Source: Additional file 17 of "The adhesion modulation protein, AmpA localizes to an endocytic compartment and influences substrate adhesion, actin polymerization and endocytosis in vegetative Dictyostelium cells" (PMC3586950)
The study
The authors compare growing (vegetative) Dictyostelium discoideum amoebae that are wild type, lack the ampA gene, or overexpress the AmpA protein, and test what AmpA does in migration, substrate adhesion, the actin cytoskeleton and uptake of medium.

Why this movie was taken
It is one of two movies of live AmpA-overexpressing cells filmed during fluid uptake (endocytosis), to be compared with a wild-type movie. The cells carry a blasticidin-resistant plasmid for ABD-GFP, the actin-binding domain of ABD120 fused to GFP; green marks F-actin. Cells sat in chambered coverslips overnight in HL5 growth medium and were imaged on a confocal microscope. Single panel, no clock in the first and last frames. 12 frames, played at 2 per second; the real interval is uncertain (the figure legend says every 20 s for 5 min, the methods every 5-10 s for 5 min). Scale bar 4.80 µm.

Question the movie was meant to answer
Where is F-actin in these cells as they take up medium, and how do its distribution and the cell outline change over time?

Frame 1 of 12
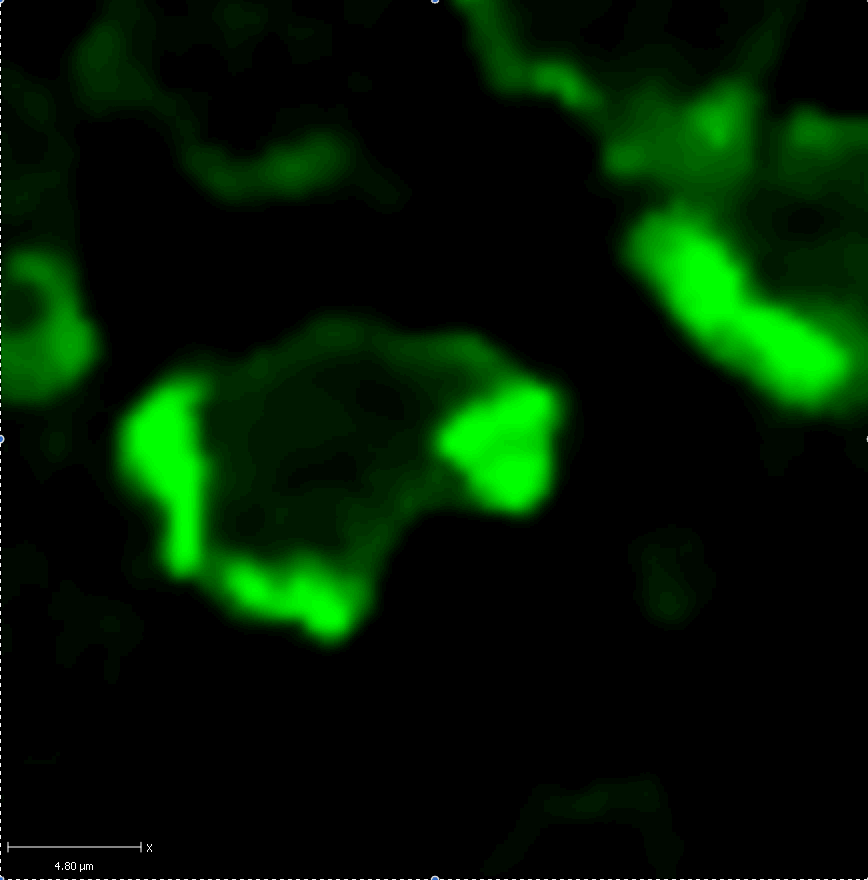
These are growing *Dictyostelium* amoebae, crawling cells that feed on liquid medium. In axenic strains most fluid enters by macropinocytosis: Arp2/3-driven actin pushes the membrane out as a cup-shaped ruffle, the rim closes over a gulp of medium, and the vesicle keeps its actin coat for only some seconds (PMC7616836). The same branched actin drives pseudopods, while a thinner, myosin II-containing cortex holds the remaining surface. ABD-GFP binds filaments, so its signal reports where F-actin is concentrated. The experiment asks whether excess AmpA, a secreted protein, changes where and how persistently these cells assemble actin as they take up medium.

The central cell, about 16 µm across, already divides its edge into several separate actin domains. It has three dense F-actin patches, on its left, lower and right edges, joined by a faint cortex around a dim cytoplasm. The right patch is a thick, blunt lobe, and the membrane between it and the lower patch is concave and actin-poor, which suggests two separate protrusions with a thin, probably taut, cortex stretched between them. The neighbour at upper right carries a band roughly 9 µm long along one edge. At the left margin, a ring of F-actin encloses a dark centre, possibly a cup or new macropinosome, but one optical section without a fluid marker cannot show uptake.

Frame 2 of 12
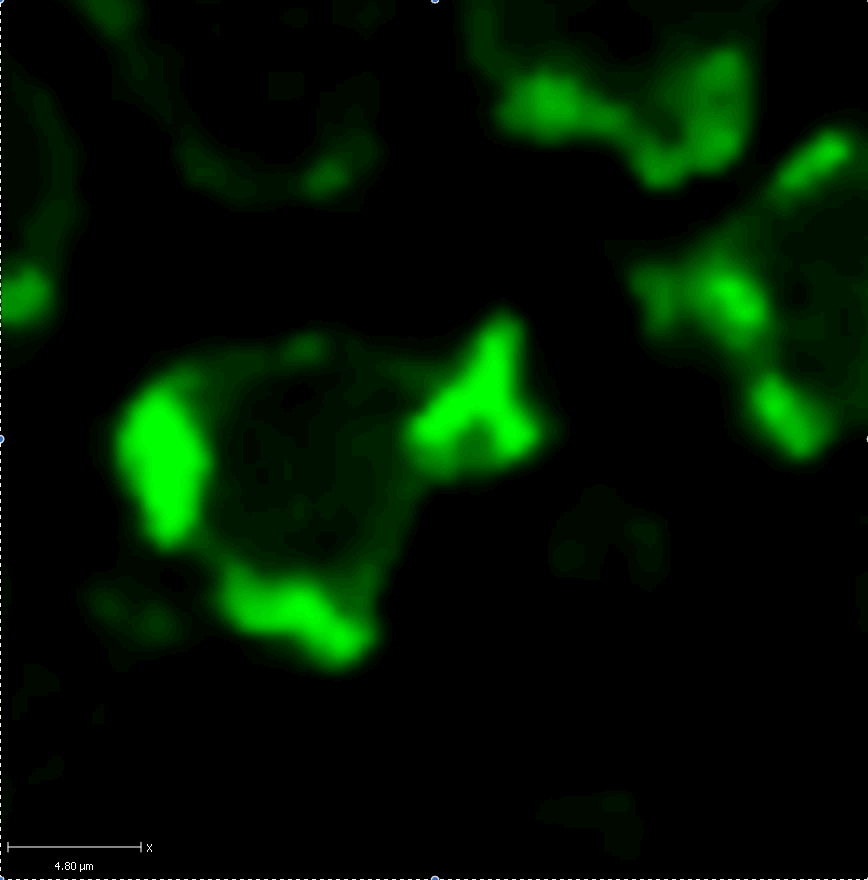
The central cell rebuilds its right-hand protrusion while keeping the other two, so its actin domains turn over independently. The blunt right lobe becomes a fork: one arm extends about 2 µm upward, while the lower side draws in and a dimmer pocket opens between the branches. New filaments probably assemble at the arm's tip while older network is dismantled behind it. The fork could be a ruffle or a cup cut in section; nothing shows it closing. The left patch shortens and thickens in place, and the lower patch moves slightly outward, so both persist for at least one interval.

The right-hand neighbour loses its continuous F-actin band, which breaks into weaker, separate patches as most of that edge withdraws, leaving a dim stub. Net disassembly with cortical contraction would explain this, though a focal shift could contribute. The cell above it gains F-actin around a notch, possibly a forming cup. The ring at the left margin is now a single patch, so its fate as a macropinosome remains unresolved.

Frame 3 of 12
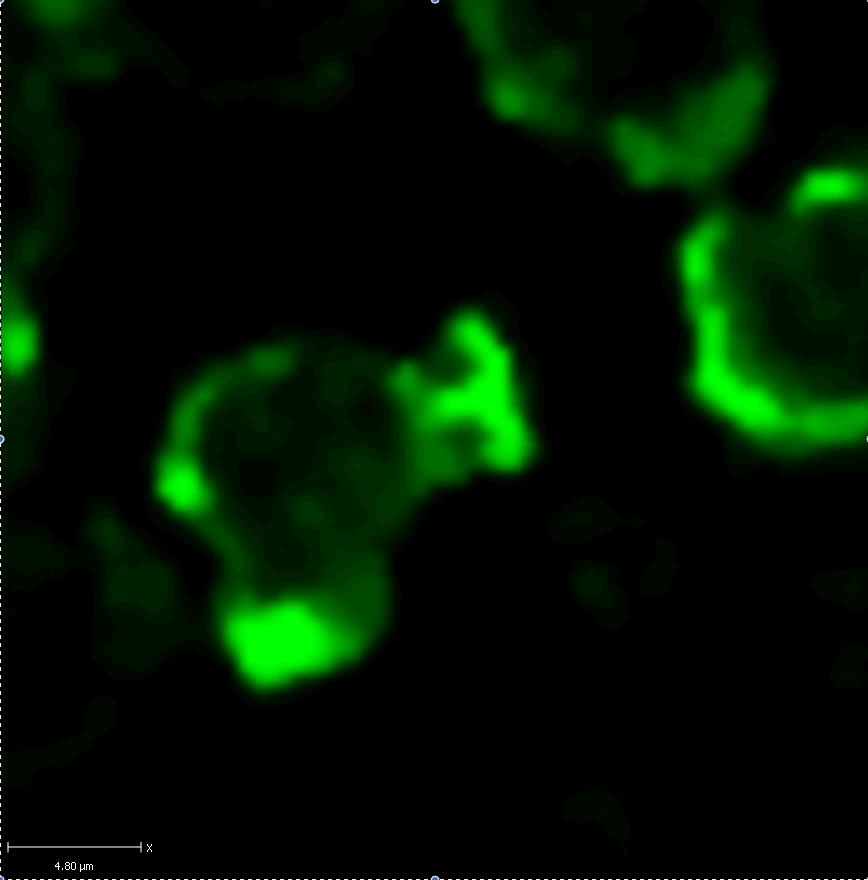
The central cell shuts down its left actin domain while pushing out its lower one. On the left, the thick patch collapses to a small spot and a thin cortical arc, losing about four fifths of its dense F-actin as that edge draws in 1.5-2 µm; this is expected if Arp2/3 assembly there stops, the network disassembles and the cortex contracts. The lower patch condenses into a dense cap on a broadening lobe that advances about 1.5 µm. Its gain is far smaller than the left side's loss and the right domain gains nothing, so the cell's dense F-actin falls overall. That looks more like net disassembly than a simple transfer between domains, though much of the signal is saturated and one section misses actin above and below.

The right protrusion stops advancing but spreads sideways: its distal F-actin forms a bar about 5.5 µm long, joined to the body by a stalk with a dim pocket on each side. That fits folded ruffles or adjoining cups in section; neither pocket has visibly sealed.

The right-hand neighbour regains a nearly continuous F-actin rim and rounds outward, so its earlier loss was brief, or partly a focal shift. In the cell above, the notch blurs and dims without leaving a recognisable vesicle.

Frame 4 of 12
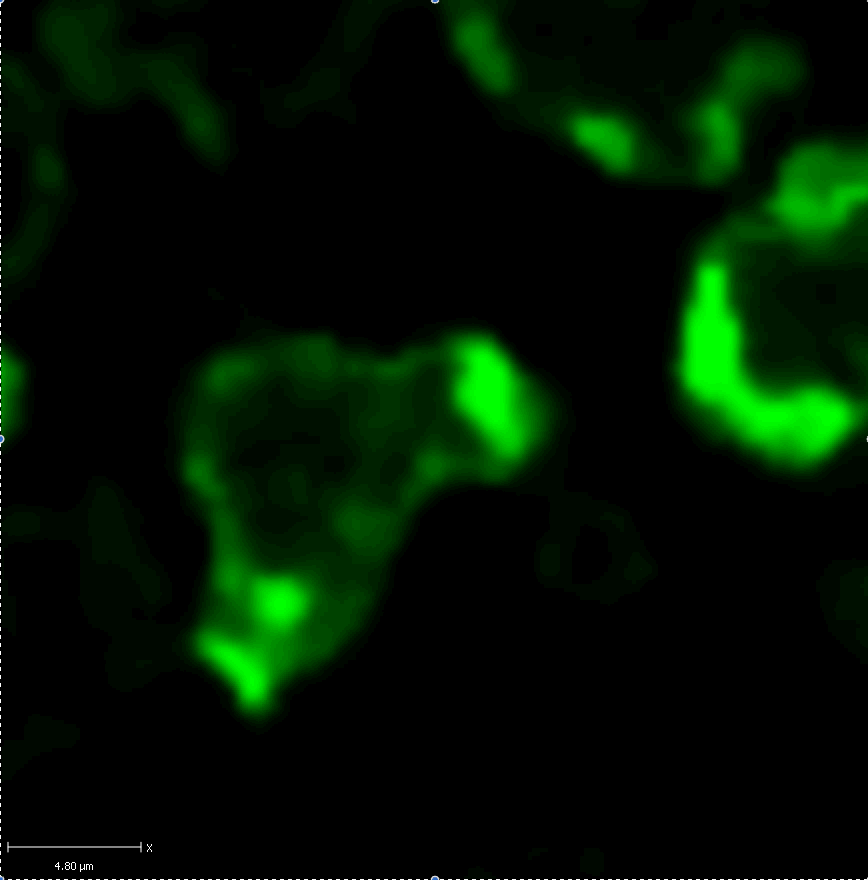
The central cell splits its lower actin domain and simplifies its right one, while finishing the shutdown on the left. The lower cap separates into a strip along the outermost edge, which advances about 1 µm, and a compact focus roughly 2 µm across lying some 3 µm inside it. New assembly probably continues at the edge. The inner focus could be a cup base, an actin-coated vesicle just drawn inward or a patch on the ventral membrane; it shows no lumen, so uptake is not established.

On the right, the stalk and side pockets give way to a broad lobe with one F-actin band near its front and an actin-poor interior, and dense F-actin there falls by about a third even as the front moves out nearly 1 µm. The folded ruffles probably flattened or merged as cytoplasm flowed in: the interior is as bright as the rest of the cytoplasm, not as dark as medium, so there is no sign of a trapped gulp. The left spot fades to thin cortex and that edge draws in about 1 µm more.

The right-hand neighbour thickens its F-actin crescent and bulges outward at its upper patch, so strong assembly spans much of its edge.

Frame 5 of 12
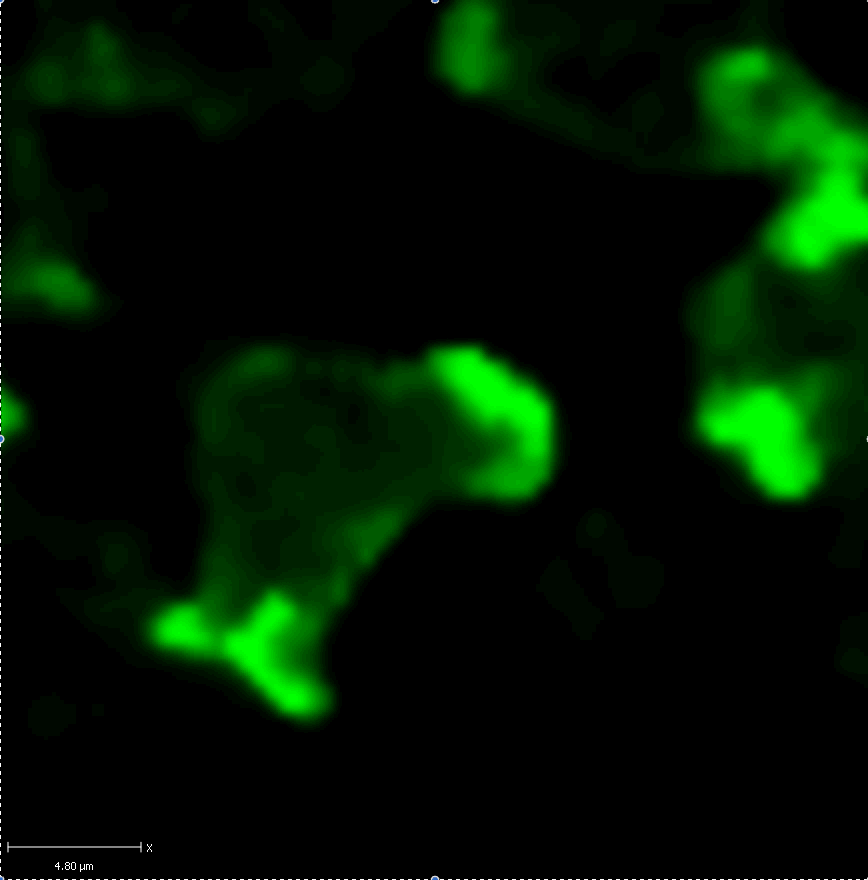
The central cell widens its lower F-actin domain into a splayed foot. The edge strip and inner focus are replaced by a connected, branching structure about 7 µm across, roughly twice the strip's span; its two ends push outward while the edge between them draws in slightly. The tip of the inner arm lies where the earlier focus was, so if they are the same structure, this favours a ruffle fold or cup base over a freed vesicle. The flank beside it withdraws by up to 1 µm, probably by cortical contraction.

At the right lobe, F-actin spreads into a crescent hugging the front, which barely advances except at its lower corner. That could be a broad pseudopod or one wall of a cup; the dim interior still opens into the cytoplasm, so nothing suggests a sealed gulp. Both domains regain dense F-actin together, so one does not grow at the other's expense here.

The right-hand neighbour strips F-actin from its flank with little retreat of that edge, so mainly network disassembly, while its lower end condenses and advances about 1 µm. Its upper patch strengthens where it meets the cell above, which forms a ring-like, possibly cup-shaped, structure there.

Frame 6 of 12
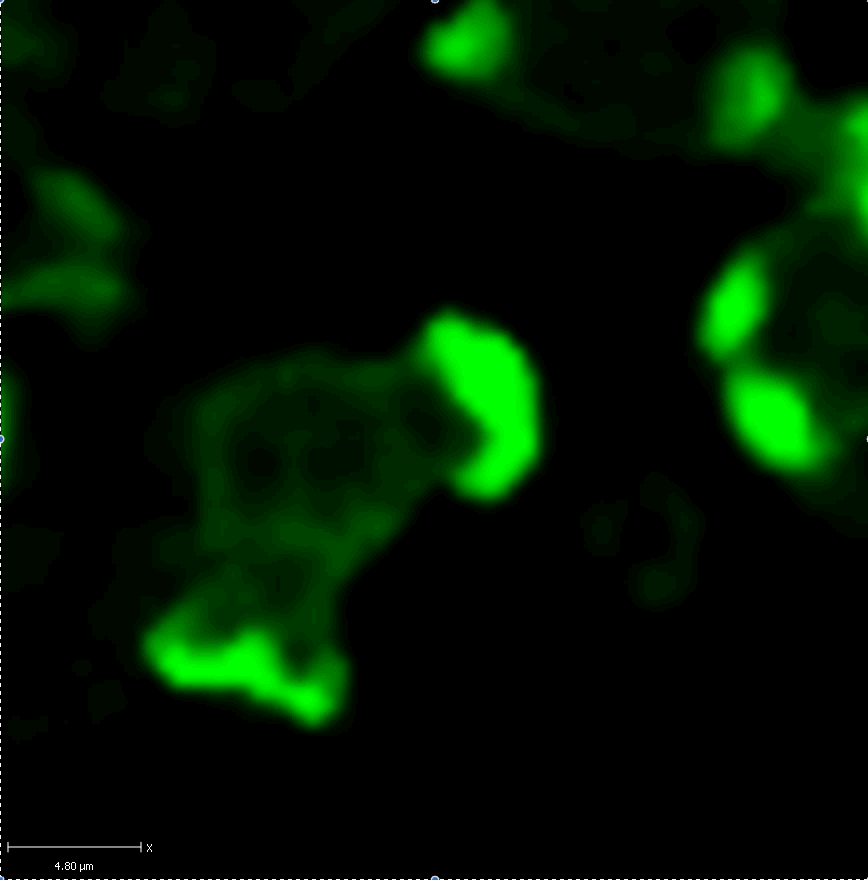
The central cell consolidates both of its active domains along the membrane. In the lower foot, the inner arm disappears and F-actin now forms a continuous band about 7 µm long at the outer edge, filling the shallow bay between its two ends. This fits a ruffle fold flattening forward, with assembly at the edge and disassembly behind it; no vesicle is seen leaving inward, so a closed gulp is less likely. The right crescent thickens and extends upward by about 1 µm while its front slips back slightly, so its F-actin gain is not producing net advance there. Membrane tension or cortical contraction may offset assembly.

The right-hand neighbour reverses its pattern: its stripped flank regains a dense patch about 4 µm long without moving outward, the patch at the contact largely clears, and the lower end draws back about 1 µm. Rapid local reassembly probably explains this, though a focal shift could contribute. The cell above loses its ring for one patch, leaving uptake unproven.

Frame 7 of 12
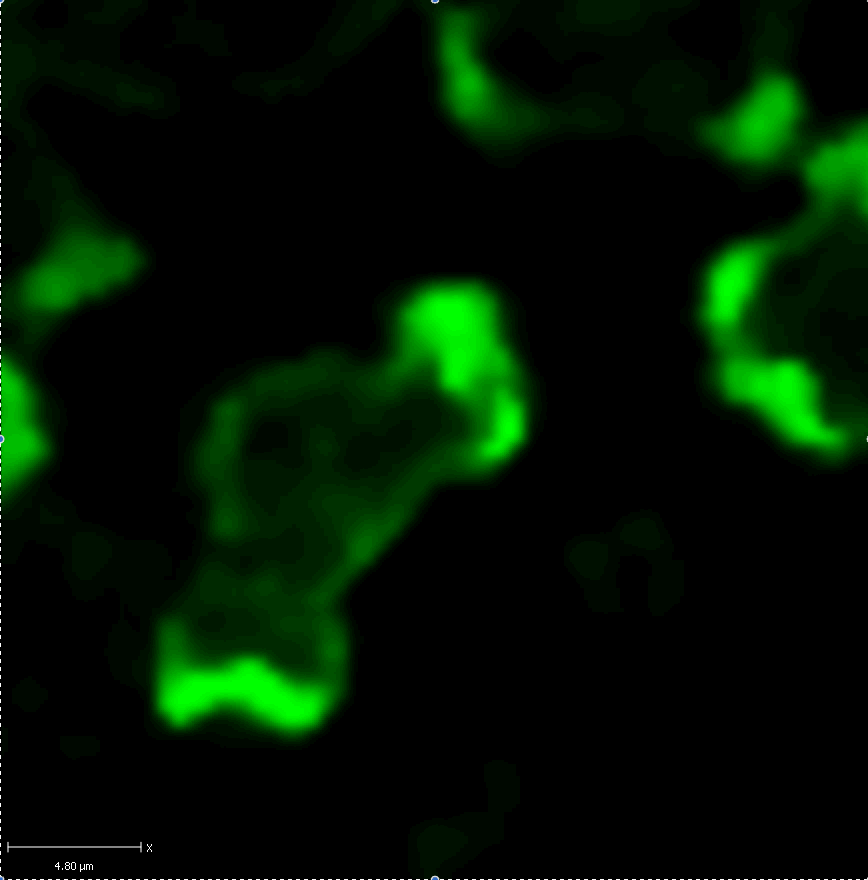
The central cell redistributes F-actin within both active domains and pulls itself into a longer, two-ended shape. At the right lobe, the crescent resolves into a dense upper block with a short inward prong and a thin strip along the lower front. The upper end advances about 1 µm while the lower end draws back slightly less. Assembly has probably shifted to one side, turning the lobe upward. The prong could be a ruffle fold or cup wall in section, but no closed vesicle is visible.

The lower foot squares off as its left half advances about 1.5 µm and its right end stalls. Its band again has a shallow outward-facing hollow, so the earlier flattening was incomplete; this may be an open cup or simply two adjacent lobes. F-actin becomes clearer along the flanks, consistent with a strengthened cortex between opposing protrusions.

The right-hand neighbour thins its lower patch as that edge withdraws, whereas the left-margin cell extends a dense patch about 1.5 µm.

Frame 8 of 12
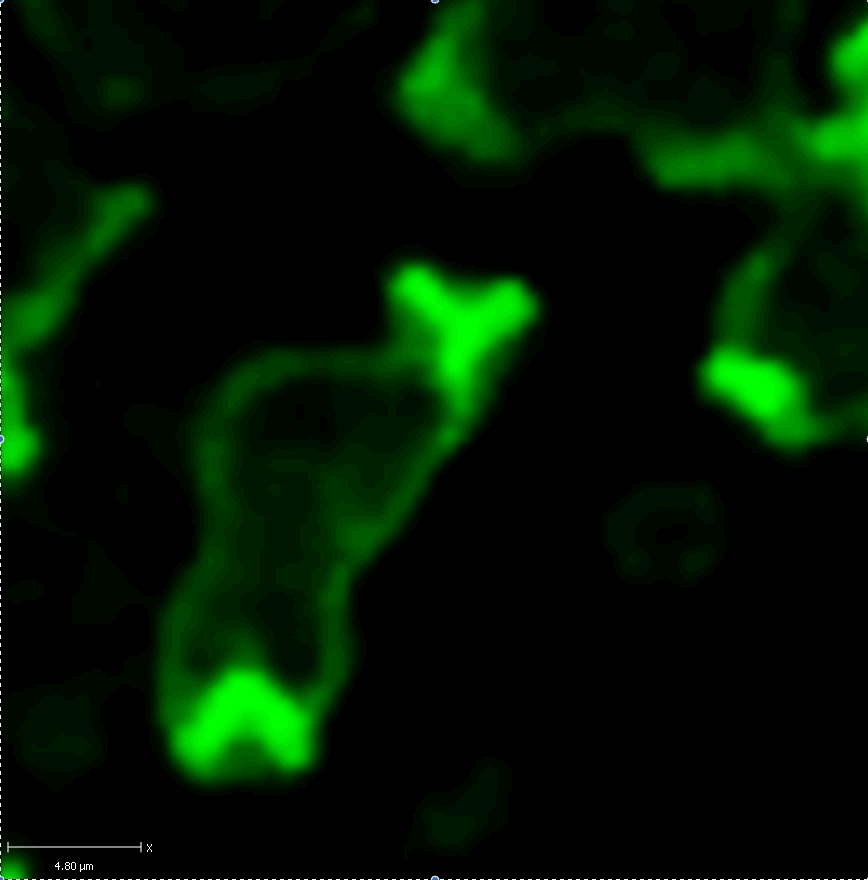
The central cell sculpts both ends into cup-like hollows facing the medium. In the lower foot, F-actin becomes an inverted V: its two arms push outward about 1.5 µm while the base between them barely moves, so the shallow hollow deepens. Assembly concentrated at the rims with a stationary base is how a macropinocytic cup grows in other *Dictyostelium* cells, which favours a cup here, although two pseudopods could look alike in section. Dim signal spans the mouth, perhaps the cup's wall lying out of focus or an early closing rim; no sealed vesicle is shown.

At the upper right, the block and prong become a Y whose arms flank an open notch, as the strip along the lower front disappears and that edge withdraws about 2 µm. Disassembly plus cortical contraction probably drives this retreat. A continuous cortex outlines the slimmer body between the two ends.

The right-hand neighbour weakens its upper patch and condenses the lower one, while the cell above broadens its left patch outward.

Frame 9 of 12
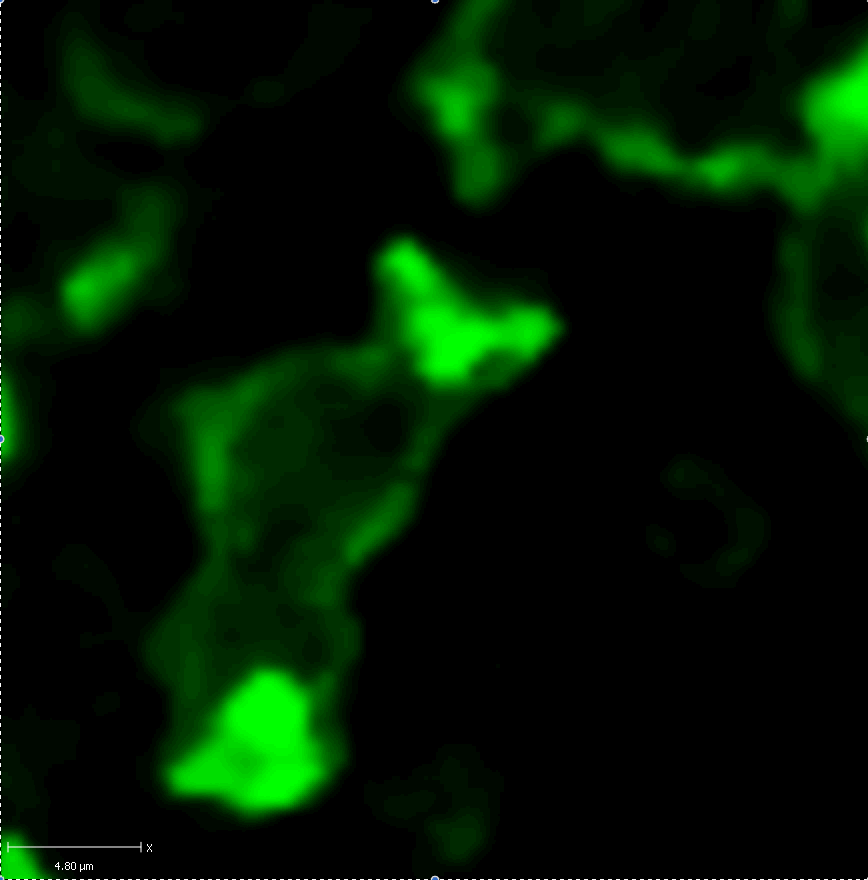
The central cell fills in its lower cup. F-actin now spans the mouth of the former V, leaving only a slightly dimmer centre about 1 µm wide, while the outer edge advances about 1 µm and the inner apex stays put. Dense F-actin in this domain rises by about half, so filling involves net assembly or more of the cup wall entering the section, and not only a rearrangement of the two arms. Rims meeting over a gulp of medium would look like this and would strengthen the cup reading. A collapsing cup or a fold moving into focus would too, and no clear lumen shows.

The upper-right Y does the opposite: its arms spread, each tip moving about 1 µm, so its notch widens. Its stem loses F-actin as the adjoining flank draws in, probably by disassembly and cortical contraction. The left shoulder thickens its cortex and bulges out about 1 µm.

The right-hand neighbour loses its dense lower patch and withdraws that edge by about 3.5 µm. Loss and retreat coincide, as expected if that network had been holding the edge out, though a focal shift could exaggerate both. The cell above gains F-actin in patches along its lower edge and strongly near the contact, while its left patch extends downward.

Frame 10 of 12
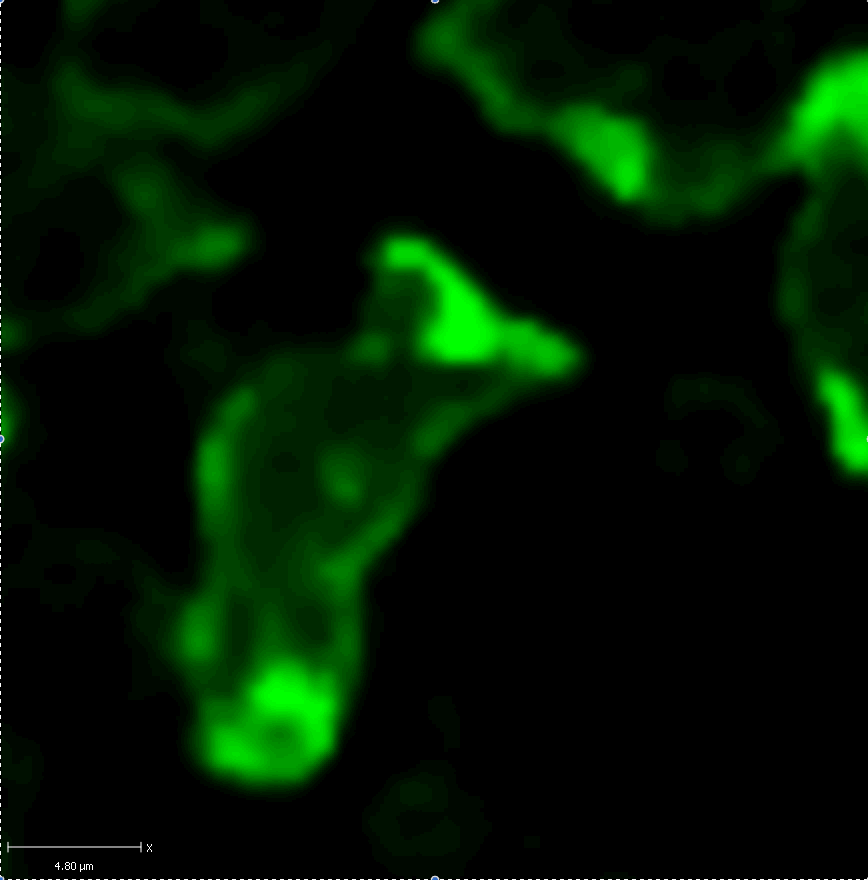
The central cell reorganises its lower F-actin into a ring about 4-5 µm across around a dim centre, while the outer edge draws back about 1 µm and dense F-actin there falls by about a third. After the V and the filled mouth, two readings fit: a macropinocytic cup narrowing or closing, or a cup starting to fail as its actin disassembles from the middle. In other *Dictyostelium* cells both outcomes occur; failing cups most often fade and lose their F-actin (PMC7614961). The centre is not as dark as the medium and the ring is weaker on its left side, so sealing remains unproven. A faint spot about 1 µm wide appears deeper in the body; it could be an actin-coated vesicle or a ventral patch, with no traced origin.

At the upper right, the Y flattens into an oblique band as its notch fills, and a dim pocket opens behind the upper arm. This weakens the cup reading there and favours a ruffle spreading into a broad front.

The cell above loses its left downward extension and concentrates F-actin in one patch midway along its lower edge. The right-hand neighbour regains a dense lower patch, and the left-margin cell extends a pointed tip.

